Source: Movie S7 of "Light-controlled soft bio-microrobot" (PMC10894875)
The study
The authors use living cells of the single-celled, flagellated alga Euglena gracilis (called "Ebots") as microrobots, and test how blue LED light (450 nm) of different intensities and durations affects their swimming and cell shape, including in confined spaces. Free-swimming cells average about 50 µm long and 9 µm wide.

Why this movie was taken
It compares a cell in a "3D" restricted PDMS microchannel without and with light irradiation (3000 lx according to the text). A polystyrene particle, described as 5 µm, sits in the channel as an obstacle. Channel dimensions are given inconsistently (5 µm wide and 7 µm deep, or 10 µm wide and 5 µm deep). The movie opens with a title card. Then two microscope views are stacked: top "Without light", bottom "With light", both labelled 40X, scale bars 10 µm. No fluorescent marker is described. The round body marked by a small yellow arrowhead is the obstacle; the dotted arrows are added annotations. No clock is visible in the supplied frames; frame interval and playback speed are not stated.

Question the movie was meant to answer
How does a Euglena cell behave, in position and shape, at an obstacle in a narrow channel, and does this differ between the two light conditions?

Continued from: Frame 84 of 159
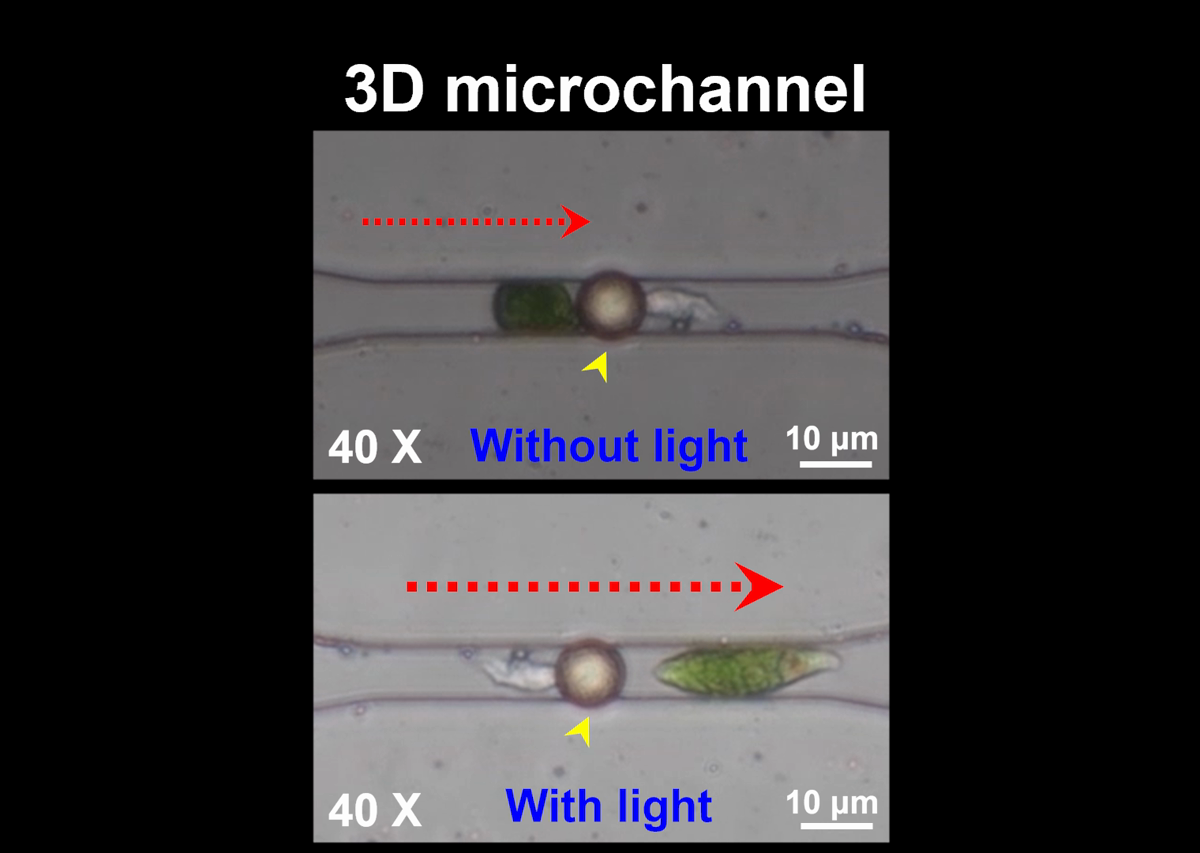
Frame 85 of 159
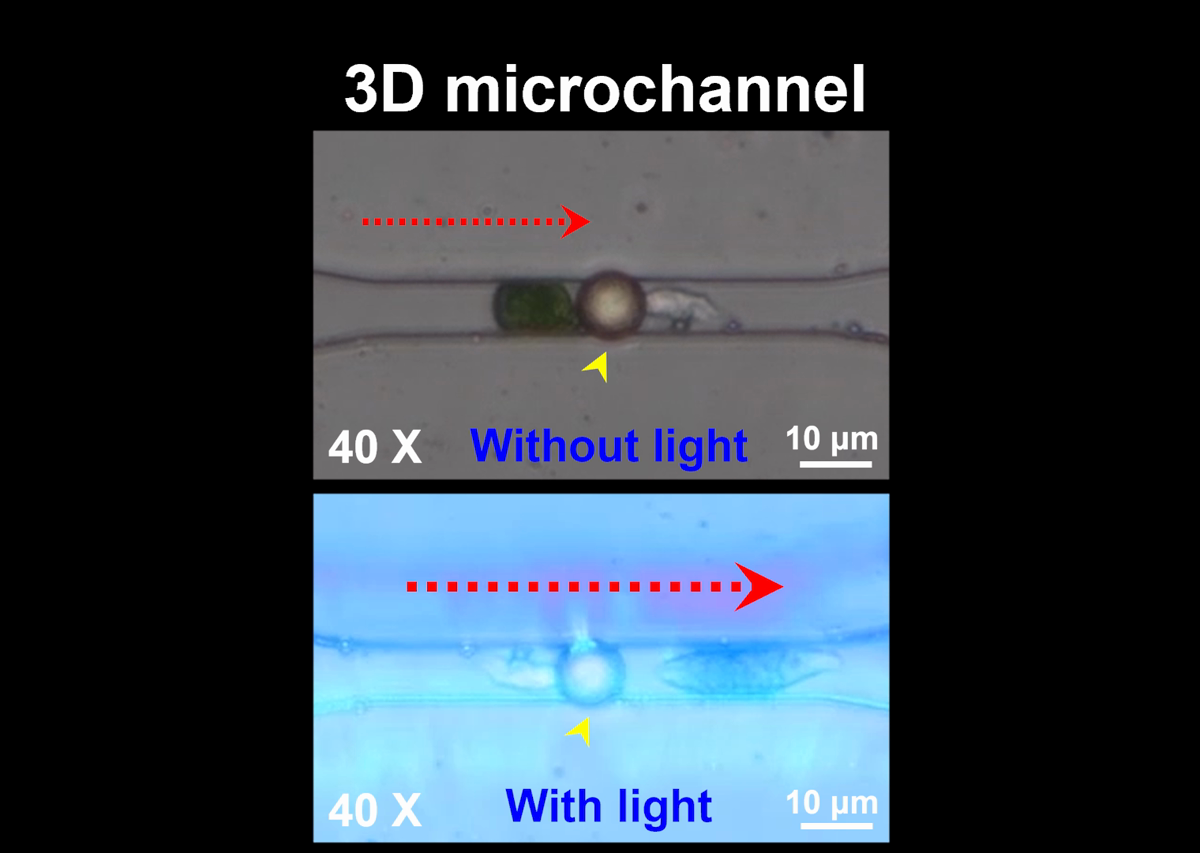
The Euglena in the "with light" view receives a second burst of blue light, this time after it has fully cleared the obstacle, so this exposure cannot have helped it pass. Its spindle outline and leading tip stay essentially in place. The rear looks slightly shorter, but glare hides its pale end, so I would not call that contraction. The internal mottling, probably packed chloroplasts, remains visible.

If the reddish patch is the eyespot, the photoactivated adenylyl cyclase lies near the leading end, and cAMP may start to rise there. The light covers the whole field, so it probably acts as a sudden step in intensity more than a directional cue. The slow drift just before it gives a baseline: a quicker advance, a stop or rounding afterward would suggest a response, though one cell could also change spontaneously.

The unlit cell remains a short, rounded plug against its particle, with no new attempt to pass.

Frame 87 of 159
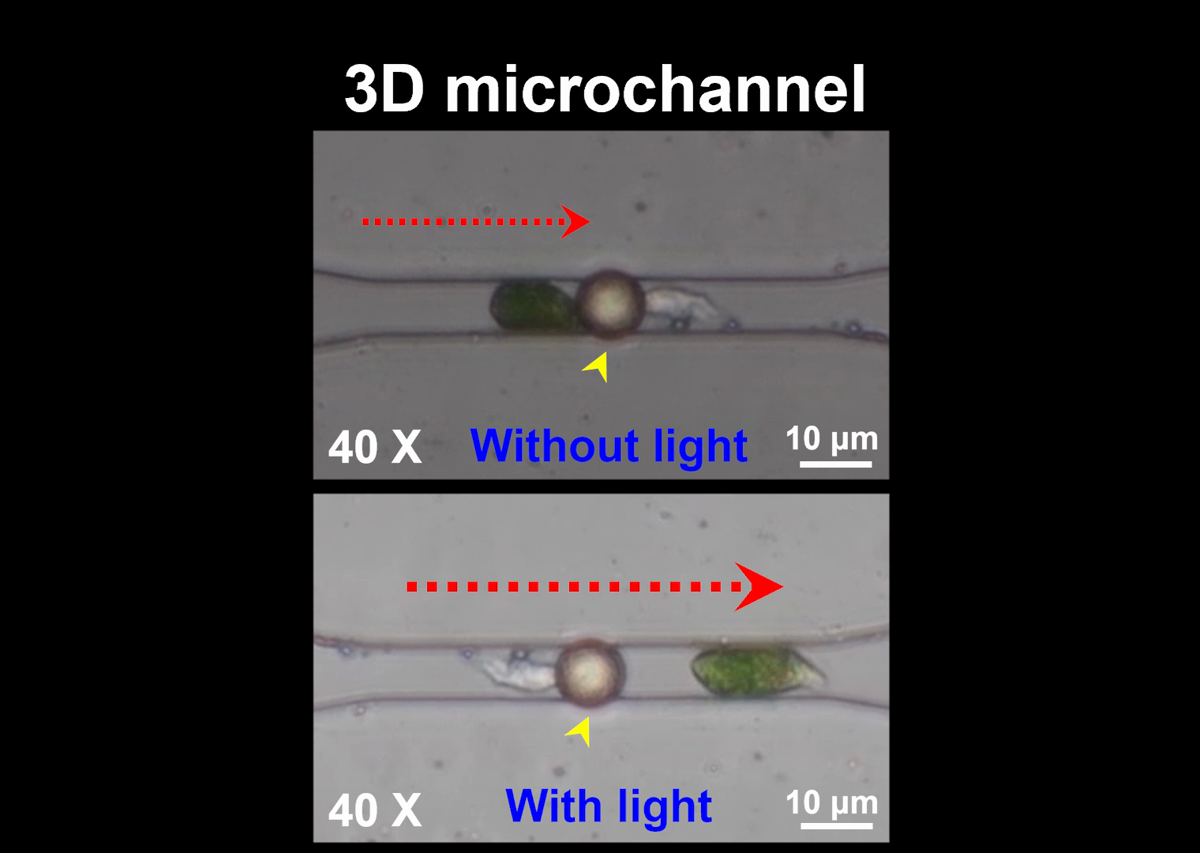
The Euglena in the "with light" view contracts as the second blue exposure ends. Its outline barely changes while the blue light is on, apart from a slight retreat of the tip. Once the light is gone the cell is about 19 µm long instead of 26 µm, with a blunter rear drawn forward by about 4.5 µm and the leading tip pulled back by about 2 µm. The chloroplast-filled body now presses close to both walls, while a reddish patch, probably the eyespot, stays near the tapered front.

Pellicle strips probably slid to shorten and thicken the cell, packing cytoplasm forward. The first flash was followed by the same change, a shortening of about 5 µm, and the obstacle-free channel of the same study shows it at all six exposures, so light-triggered metaboly is now a good reading. It is not proof in this cell, because the unlit cell also rounds abruptly without a flash and a cut in the recording could sharpen the step. Because both ends move inward, this is mostly reshaping, with little net advance.

The unlit cell only rounds its rear slightly and tapers toward its particle, still without passing.

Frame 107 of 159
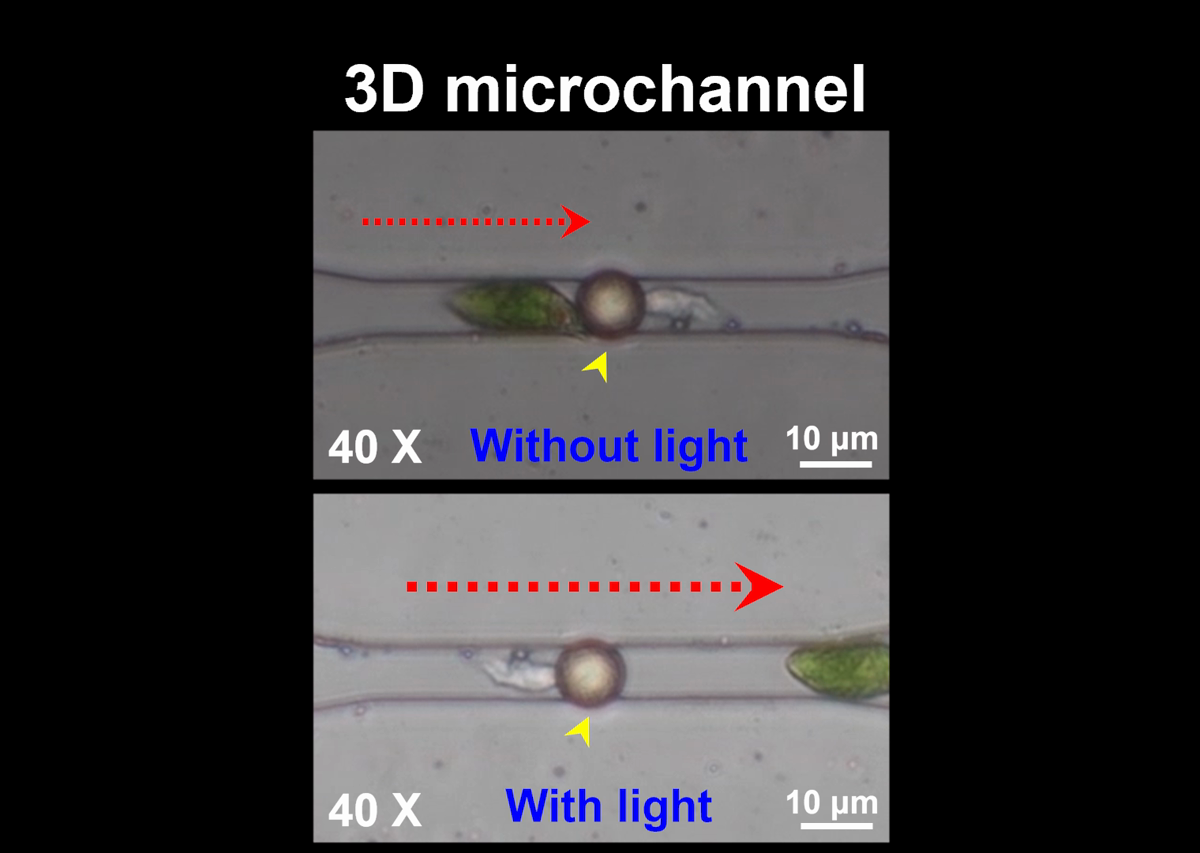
The Euglena in the "with light" view recovers from its contraction and moves on toward the channel exit. Its slender, pale front extends first, by about 7 µm, while the rear follows by about 3 µm. The rear then snaps forward another 3.5 µm within one frame, rounding and darkening while the tip holds still, and no blue light is evident, so this cell can also contract without a simultaneous flash. The rear gains roughly 13 µm overall, then nearly stalls as the front leaves view. Alternating front extension and rear contraction look like a crawling cycle, probably driven by pellicle sliding against the walls, with flagellar thrust perhaps helping.

The unlit cell launches its most extended attempt yet. It lengthens rearward by about 12 µm and pushes a thin, faintly green process between the particle and the wall. The process passes the particle's middle and nearly reaches its far edge, lying about 2 to 3 µm outside the wall line, perhaps in a seam or yielding PDMS. It then withdraws, rounds up to about 12 µm and stretches again. A reddish patch beside the particle, probably the eyespot, suggests it too probes front first. Repeated extension and retraction without visible blue light shows that metaboly itself does not require the flash; what fails is moving the cell body through.

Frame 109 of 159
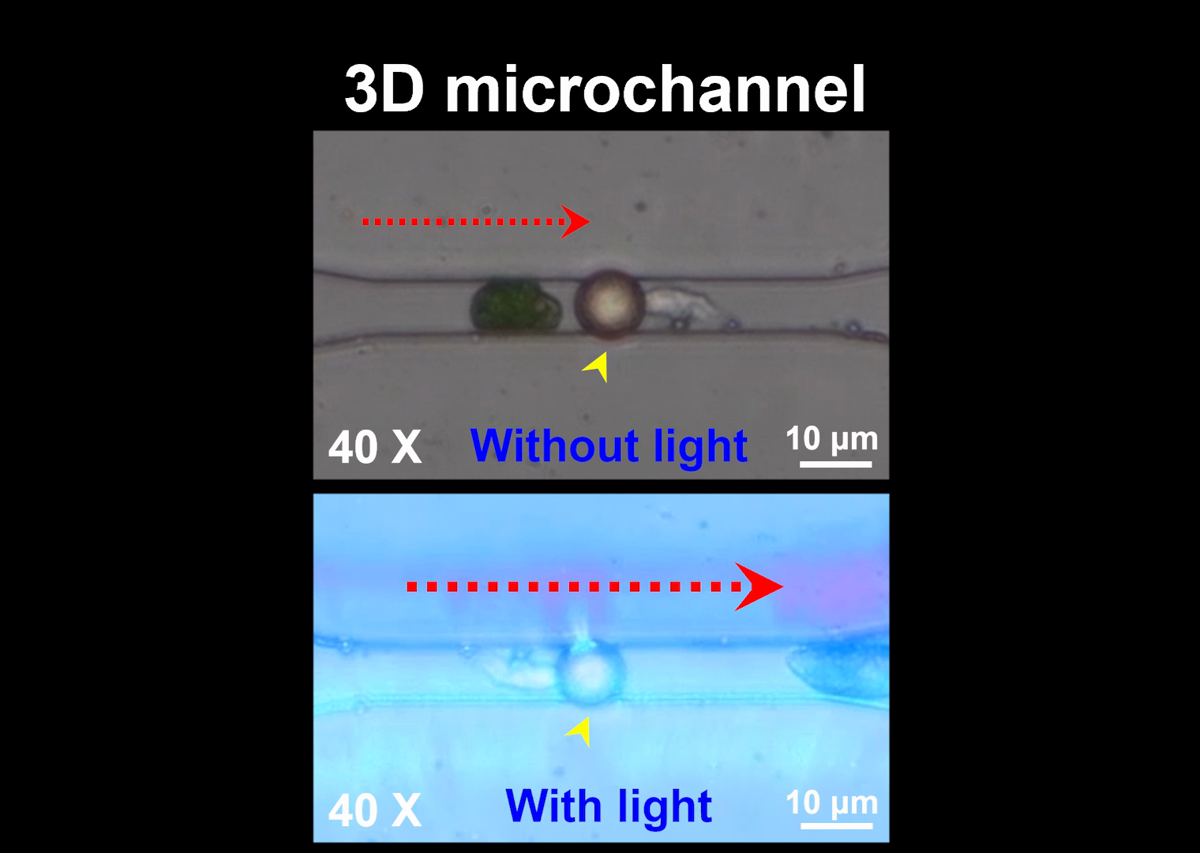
The unlit Euglena ends another probing attempt by pulling its front off the obstacle and rounding up. Just before this, its rear blunts while the thin front process reaches about 3 µm farther along the wall beneath the particle, carrying a green tint, so some chloroplast-bearing cytoplasm probably entered it. Then, abruptly, the process withdraws about 6 µm and the rear comes forward about 3 µm, leaving a dark plug about 13 µm long and some 2 µm short of the particle. Pellicle sliding probably drew both ends in, as in the earlier retraction, though a cut could exaggerate the speed. Blunting the rear may have pushed cytoplasm forward, but not enough for the body to follow.

The Euglena in the "with light" view receives a third blue exposure. Its visible tapered rear neither moves nor blunts, and it had already stalled beforehand, so no immediate response is evident; its front is out of view, so total length cannot be judged.

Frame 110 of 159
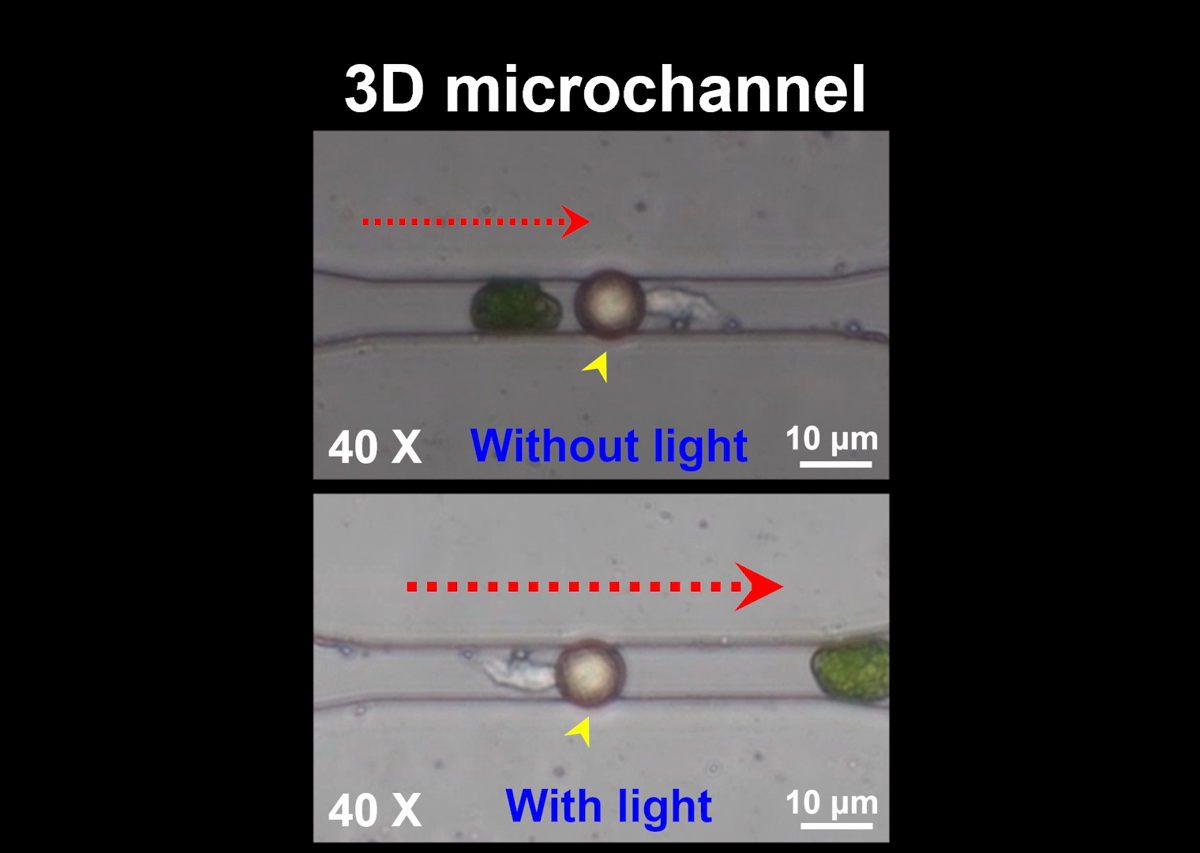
The Euglena in the "with light" view draws in its rear as the third blue exposure ends, much as it did after the first two. The rear, tapered and motionless under the light, is now blunt, nearly spans the channel and sits about 3.5 µm farther forward, with chloroplasts filling it almost to its edge. Pellicle strips probably slid to widen and shorten this end, pushing cytoplasm forward. The front is out of view, so whole-cell shortening cannot be confirmed, and part of the shift may be forward travel, but the blunting itself is reshaping.

A third contraction-like change directly after a flash strengthens the case for light-triggered metaboly, even though the cell was wedged around the particle the first time and free of it the other two. The same cell has also contracted once between flashes, and a cut in the recording at light-off could make a slower change look sudden.

The unlit cell stays rounded just short of its particle, unchanged.

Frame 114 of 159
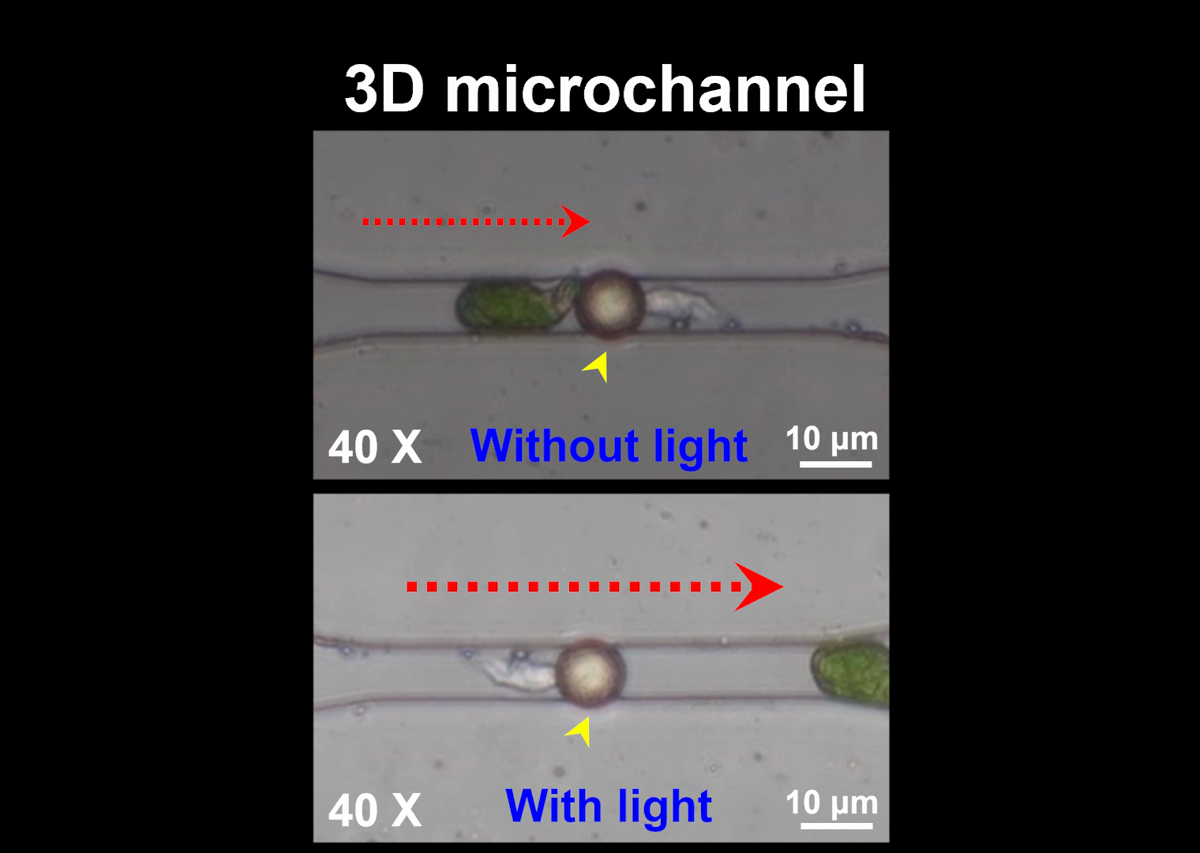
The unlit Euglena starts a fresh attempt and now probes the opposite side of the particle. Its plug abruptly elongates from about 12 to 18 µm as the rear extends backward by about 3 µm and a pale, narrow front reaches the particle, with the reddish patch at its base again fitting an eyespot in the leading end. That front then swings from the particle's middle into the corner by the other wall, while the rear shortens by about 1 µm and the shape holds. Pellicle sliding probably extends and bends this process, though cell rolling could help redirect it. The chloroplast-filled body stays behind and nothing appears beyond the particle.

The Euglena in the "with light" view tapers its visible rear backward by nearly 2 µm, then blunts and draws it in again by about 2 µm. No blue light is evident this time, so blunting also occurs as ongoing metaboly or as an aftereffect of the last exposure. It is smaller than the 3 to 5 µm steps that directly followed the three exposures, so it tempers the light-triggered reading without removing it.

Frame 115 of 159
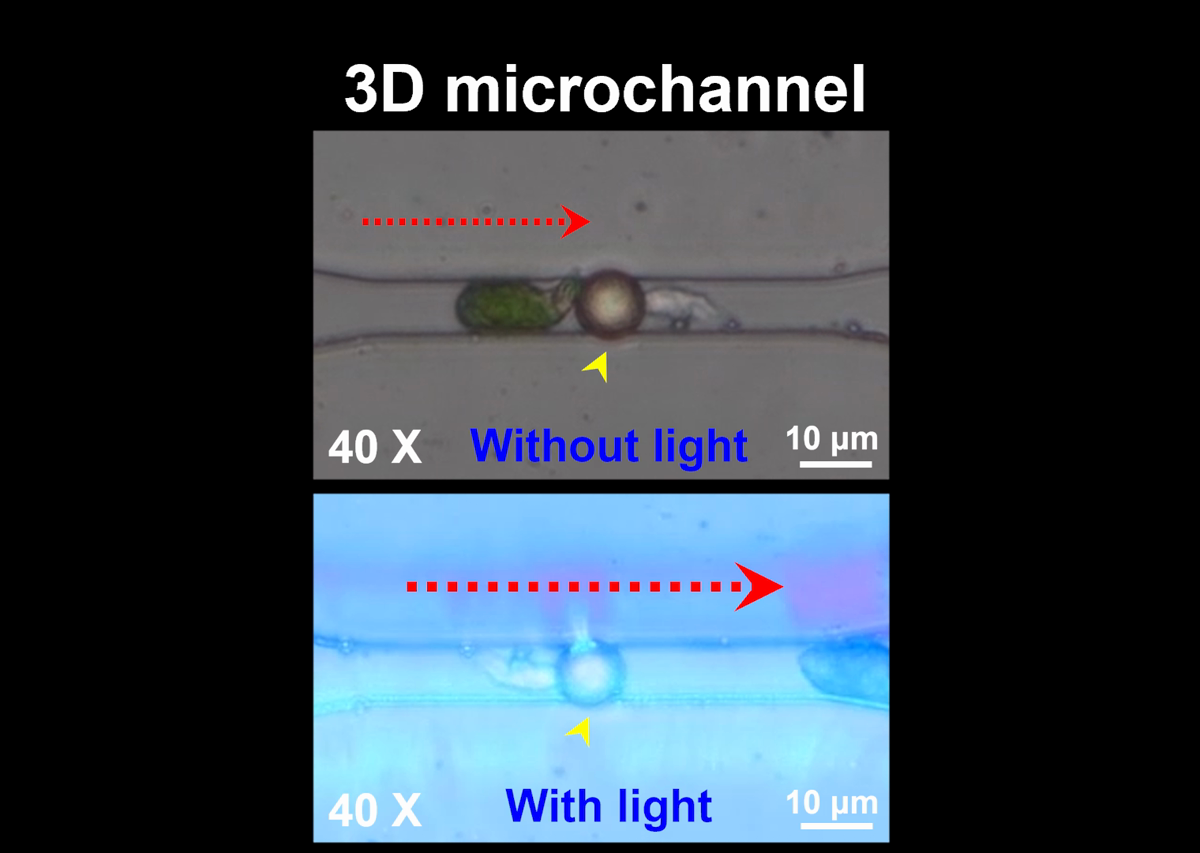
The Euglena in the "with light" view receives a fourth blue exposure, and its rear is now tapered instead of blunt, reaching about 1.5 to 2 µm farther back toward the particle. Glare would be more likely to hide this edge than extend it, so the change is probably real. Pellicle sliding could narrow this end, but the whole cell may also have slipped backward slightly, as its front is out of view.

This is the opposite of the contraction seen as the first three exposures ended, and it is already present in the first blue image, so it is more likely to have begun before the light. It is similar in size to the rear's tapering and blunting just before, without visible blue light, so it may be another turn of ongoing metaboly. A cut at light-on could also join two separate moments. The cell cleared the particle long ago, so this light says nothing about passage.

The unlit cell holds its shape, with its narrow front still in the corner between particle and wall.

